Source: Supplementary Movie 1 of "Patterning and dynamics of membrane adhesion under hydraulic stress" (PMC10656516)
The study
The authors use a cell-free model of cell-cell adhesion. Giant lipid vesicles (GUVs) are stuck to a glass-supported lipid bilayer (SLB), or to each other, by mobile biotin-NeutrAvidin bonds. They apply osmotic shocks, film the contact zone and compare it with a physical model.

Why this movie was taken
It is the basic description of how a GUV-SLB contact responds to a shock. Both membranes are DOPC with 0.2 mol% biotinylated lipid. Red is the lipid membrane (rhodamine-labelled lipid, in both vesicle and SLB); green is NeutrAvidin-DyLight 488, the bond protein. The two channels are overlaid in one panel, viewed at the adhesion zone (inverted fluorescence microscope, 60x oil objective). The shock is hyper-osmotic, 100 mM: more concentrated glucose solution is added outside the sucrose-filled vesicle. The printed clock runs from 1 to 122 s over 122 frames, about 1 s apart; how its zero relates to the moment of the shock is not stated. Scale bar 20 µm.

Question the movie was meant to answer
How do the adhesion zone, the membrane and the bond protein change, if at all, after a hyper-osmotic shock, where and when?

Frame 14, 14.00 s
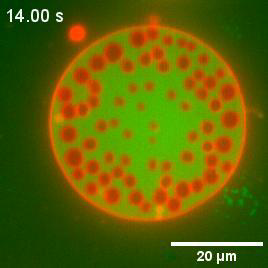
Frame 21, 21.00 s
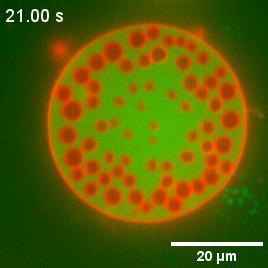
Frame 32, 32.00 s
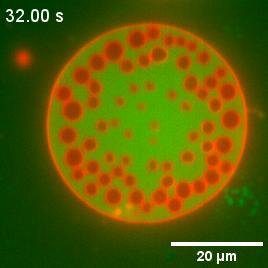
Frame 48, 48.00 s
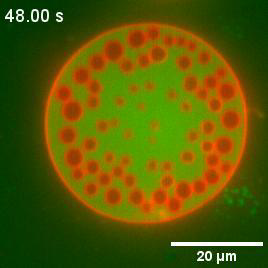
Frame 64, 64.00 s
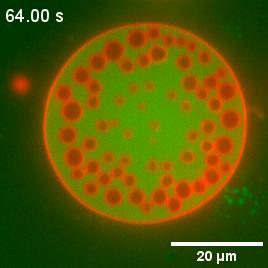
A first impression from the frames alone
Bonds refill under central pockets while the lipid spot or ring stays: possible necking into buds instead of drainage. Seen: the innermost pockets lose their NeutrAvidin deficit steadily until the faintest barely differs from the bonded zone around it, yet each keeps a lipid-rich spot of nearly the same width and place. By about 80-122 s several intermediate pockets at the inner border look like a lipid ring around a middle that has regained some NeutrAvidin, whereas large marginal pockets keep a NeutrAvidin-poor core. If water simply leaked out and the membranes settled flat, the extra lipid signal should fade in step with the deficit. Inference: bonds may be zipping inward beneath a dome, narrowing its neck so that trapped water is carried on a bud into the vesicle. Excess membrane from deflation would favour this. The pocket would then be removed topologically, without draining through the cleft.

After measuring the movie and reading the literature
Bond protein returns to pockets without flattening
In one vesicle, the five smallest of the water pockets measured under it lost most of their bond-protein shadow within two minutes while keeping most of their extra membrane, so they are probably not simply draining flat; whether they are pinching off was not tested.

When a stuck vesicle loses water, pockets open in its contact zone and bond protein is expelled from them. The first reader saw small central pockets regain bond protein while their extra lipid stayed, and suggested pinching into buds. No test of a neck is possible here, because the movie has no depth information.

What is seen is narrower than claimed. In the five smallest central pockets, five of five lost more bond-protein deficit (1-35% kept) than lipid excess (71-80% kept). Lipid also declined. Large pockets kept only 61% of their deficit because the bonded zone dims; correcting for this leaves the effect in the five small pockets but removes it, on average, from the ten intermediate ones. The late 'rings with refilling middles' are not a late event. Published stills of this vesicle at 300 s agree by eye.

Absolute bond-protein signal rises in the cores of 24 of 24 pockets while bare bilayer dims. In the DNA-bond movie, where pockets really drain, the same measure falls in five of five, and holes mostly shrink and then vanish abruptly. Two of eight kept a lipid peak briefly at the end, so the contrast with draining is not absolute.

Several results limit the claim. The small shadows broaden rather than narrow, against simple inward zipping, but they are near resolution. Fixed specks soften slightly and movie compression distorts the red channel. Blur alone does not reproduce the loss, and focus hold was used. Initial depth, not position, predicts the loss, so pocket size and optics are not separated.

In the paper's figures, other vesicles show holes becoming brighter than the bonded zone by 30 min with lipid rings still present (Fig. S3), and green rising at bud sites (Fig. 5a). I infer that bond protein comes to lie on the blister membrane or floor while the dome persists, at about 45%. Early neck closure stays at about 25%. Neither is tested.

The bud mechanism is the paper's own: cap-to-bud change over several to tens of minutes, with possible necks. Figs 4 and S4 add nothing on single-pocket refill. Inward budding after deflation is also known elsewhere. What remains is an early onset measured in one vesicle, and a protein gain that the figures show and the text I read does not discuss. Depth stacks, a trapped dye and bleaching of dome protein would decide.

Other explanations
1. Bonds zipping inward with neck closure (first reader). For: the paper shows cap-to-bud change with possible narrow necks; lipid kept over a shrinking NAV deficit fits in 5 of 5. Against: no narrowing seen (though near resolution), core NAV rises in large pockets too, and the paper dates budding to several to tens of minutes. About 25%.

2. Draining or ripening collapse. For: the paper reports it; small pockets should shrink first; retained lipid is only 0.61-0.85, and 2 of 8 Movie 4 pockets kept a lipid peak briefly at the end. Against: slow fading in place over 100 s, 5 of 5. About 10%.

3. Bleaching over a fixed background. For: explains most raw contrast loss in the ten intermediate and nine large pockets. Against: core counts rise in 24 of 24, and do not in Movie 4. Contributor only.

4. Focus or blur. For: specks soften and small shadows broaden. Against: large-pocket edges stay sharp; small-pocket summed deficit falls 24.8 to 10.8, against 18.6 after 3-px blur; focus hold was used. About 10%.

5. Chroma compression distorting red. For: square red spots and larger Cr loss. Against: published stills agree by eye. About 10%.

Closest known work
PMC10656516 (source, opened): same system and same vesicle. Budding stated; NAV refill and inversion visible in Figs 1e, 5a and S3. Left as new: only the per-pocket measurement, its onset before 2 min, and the Movie 4 comparison.

PMC10859933 (opened): deflated giant vesicles form spherical invaginations that can be internalised. Same shock type and topology; no bond protein, and buds mainly on the distal side. It cites Moreno-Flores 2016, on inward multivesiculation at the basal membrane of adherent vesicles; not opened, known by title only.

PMC8445475 (not opened): lumen coarsening theory. PMC9240675 (not opened): peeling with mobile bonds.

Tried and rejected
Blur as sole cause (simulated). Plain bleaching as sole cause. Late-forming rings. Decoupling in intermediate pockets: dropped, since the common-mode correction removes it. Gaussian lipid volumes and late green widths are unreliable, so aperture values are used; intermediate lipid widths hit the 7-px limit. First Movie 4 script failed and was rerun.

